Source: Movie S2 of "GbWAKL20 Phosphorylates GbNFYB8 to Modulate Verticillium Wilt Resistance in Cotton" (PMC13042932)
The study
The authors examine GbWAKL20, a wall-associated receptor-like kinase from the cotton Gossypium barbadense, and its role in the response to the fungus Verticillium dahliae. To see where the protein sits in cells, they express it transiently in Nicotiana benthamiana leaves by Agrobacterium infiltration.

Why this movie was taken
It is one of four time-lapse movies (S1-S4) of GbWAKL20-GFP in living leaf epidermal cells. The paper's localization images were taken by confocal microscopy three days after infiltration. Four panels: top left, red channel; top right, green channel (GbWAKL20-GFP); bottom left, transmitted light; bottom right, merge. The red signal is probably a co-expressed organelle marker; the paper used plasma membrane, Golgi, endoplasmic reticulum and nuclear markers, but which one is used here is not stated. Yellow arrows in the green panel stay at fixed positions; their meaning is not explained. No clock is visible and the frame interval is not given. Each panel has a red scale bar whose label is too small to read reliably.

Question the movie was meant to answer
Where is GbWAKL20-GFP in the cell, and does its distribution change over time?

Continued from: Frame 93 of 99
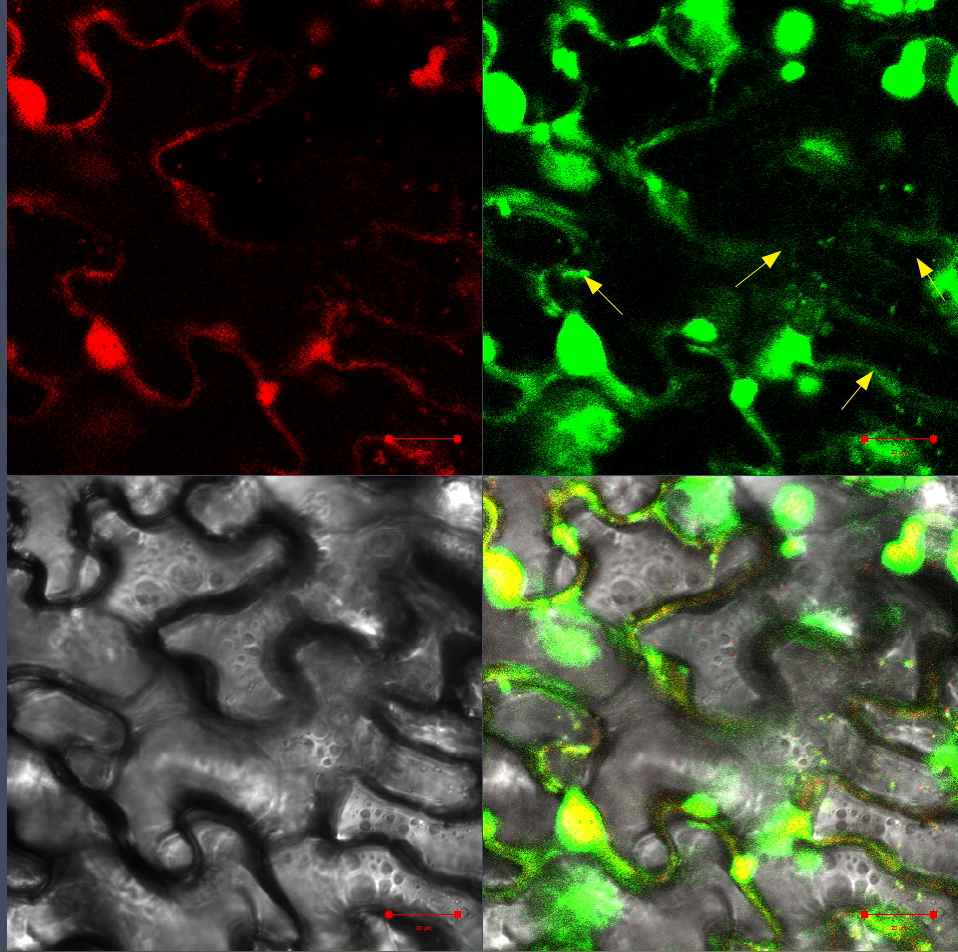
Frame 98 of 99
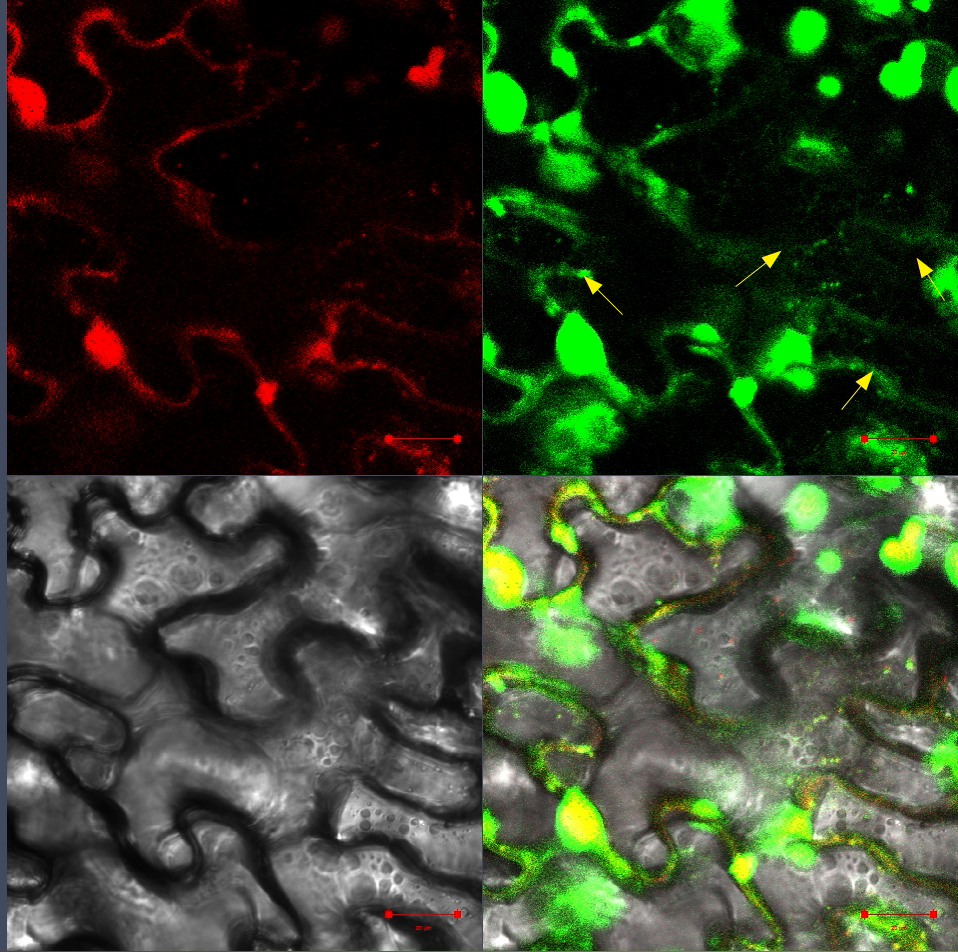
The cells keep their cortical GbWAKL20-GFP in place to the end while small endomembrane or cytoplasmic pockets still move. The walls hold position, so this is not drift. In the upper right, the GFP bead that had lain beyond the lobe tip moves away from its larger neighbour and rounds up. The strong marker spot that overlapped it does not follow: a marker spot almost without GFP stays beside the lobe margin while the bead keeps only faint marker, so two compartments had probably overlapped. Beneath the full end of the former bridge, the marker-poor body presses up and flattens against it, though fusion is unproven.

Near the middle arrow, puncta line up again in short rows, which supports repeated use of a track, probably actin, by Golgi or other vesicles. The strand below the upper margin breaks into faint GFP spots while its marker stays bright, and the rod by the left arrow shrinks to a GFP bead with a dim tail while its marker still forms a bar. GFP and marker are therefore not one fixed pool. The bridge does not refill.

Overall, the movie supports stable margin label plus mobile internal pools. It cannot separate plasma membrane from cortical cytoplasm, identify the marker, or show internalization.

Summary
These *Nicotiana benthamiana* epidermal cells carry GbWAKL20-GFP in a persistent layer along their margins and in mobile internal pools. A receptor-like kinase of this type normally travels from ER through Golgi to plasma membrane. The mobile pools are probably endomembrane-rich cytoplasm; in this species myosins drive the streaming that carries organelles and vesicles (PMC4591342), but neither actin nor myosin was tested here. No clock is visible, so times are frame numbers, and only 39 of the 99 frames are distinct images.

At frame 1, GFP lines the lobed margins, rings a nucleus-like compartment and fills large bodies. By frame 26, beads have left the margins and the body at the lower-right arrow has stretched and slid away. By frame 44, two GFP-rich pockets have joined into a bridge, which thins by frame 77. By frame 64, puncta and net-like strands are visible, partly because focus shifted. The lower-right pocket refills by frame 77, then lifts off the margin and is lost by frame 90. Late in the movie, some margins have lost about half their signal, often in both channels, while others hold. Such uneven dimming, with mean GFP only about 7% lower, favours a focus change over uniform bleaching or protein removal.

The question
The movie answers partly. GbWAKL20-GFP lies at the cell periphery and in internal bodies and puncta (frames 1, 26, 64, 98). Its local distribution changes: pockets move, merge, separate and refill (frames 26, 51, 77, 90), while peripheral label persists at most margins. I saw no clear net shift from periphery to interior, but the focus change, saturation and the sample jump at frames 90–93 prevent measuring one. Movie S1, with the same panel layout, also shows margin label with moving bodies. Plasma membrane cannot be separated from cortical cytoplasm, and the unnamed marker overlaps only in part, so no organelle can be assigned. Neither secretion nor endocytosis is shown, no fungal treatment is described here, and none of the four movies is described as a free-GFP control.

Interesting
1. The margin at the lower-right arrow empties, refills and empties again (frames 1, 26, 77, 90). It could be a preferred streaming lane, although the first body left along the margin and the second lifted off it. Moderately sure of the recurrence, less of the mechanism. Test: image an actin reporter in stacks, with and without latrunculin B.

2. Marker and GFP can part. Marker-bearing spots with little or no GFP lie inside the large central cell through much of the movie (for example frames 16–46 and 85–98), some large GFP bodies are marker-poor, and a bead and a marker spot separate at frames 93–98. This could mean separate compartments, unequal expression or autofluorescence. Fairly sure of the mismatch, unsure of its cause. Test: single-construct controls, unsaturated imaging and named Golgi, ER and endosome markers.

3. The round mobile bodies need not be normal traffic. Another membrane protein expressed as an eGFP fusion in this leaf induces spherical, mobile "bulbs" in the vacuole that largely exclude a tonoplast marker (PMC3438137), and a cotton relative, GhWAK77-GFP, was reported only at the plasma membrane in tobacco epidermis (PMC8122570). The bodies here may be partly an expression effect. Low to moderate confidence. Test: a tonoplast marker, lower expression and a free-GFP control.

4. Puncta form rows near the middle arrow, scatter and line up again (frames 51, 64, 98). They may be Golgi or vesicles reusing a track, although focus could reveal a lasting row intermittently. Low to moderate confidence. Test: fast volumetric tracking with Golgi and actin markers; FM4-64 and brefeldin A would test endocytic or secretory identity.

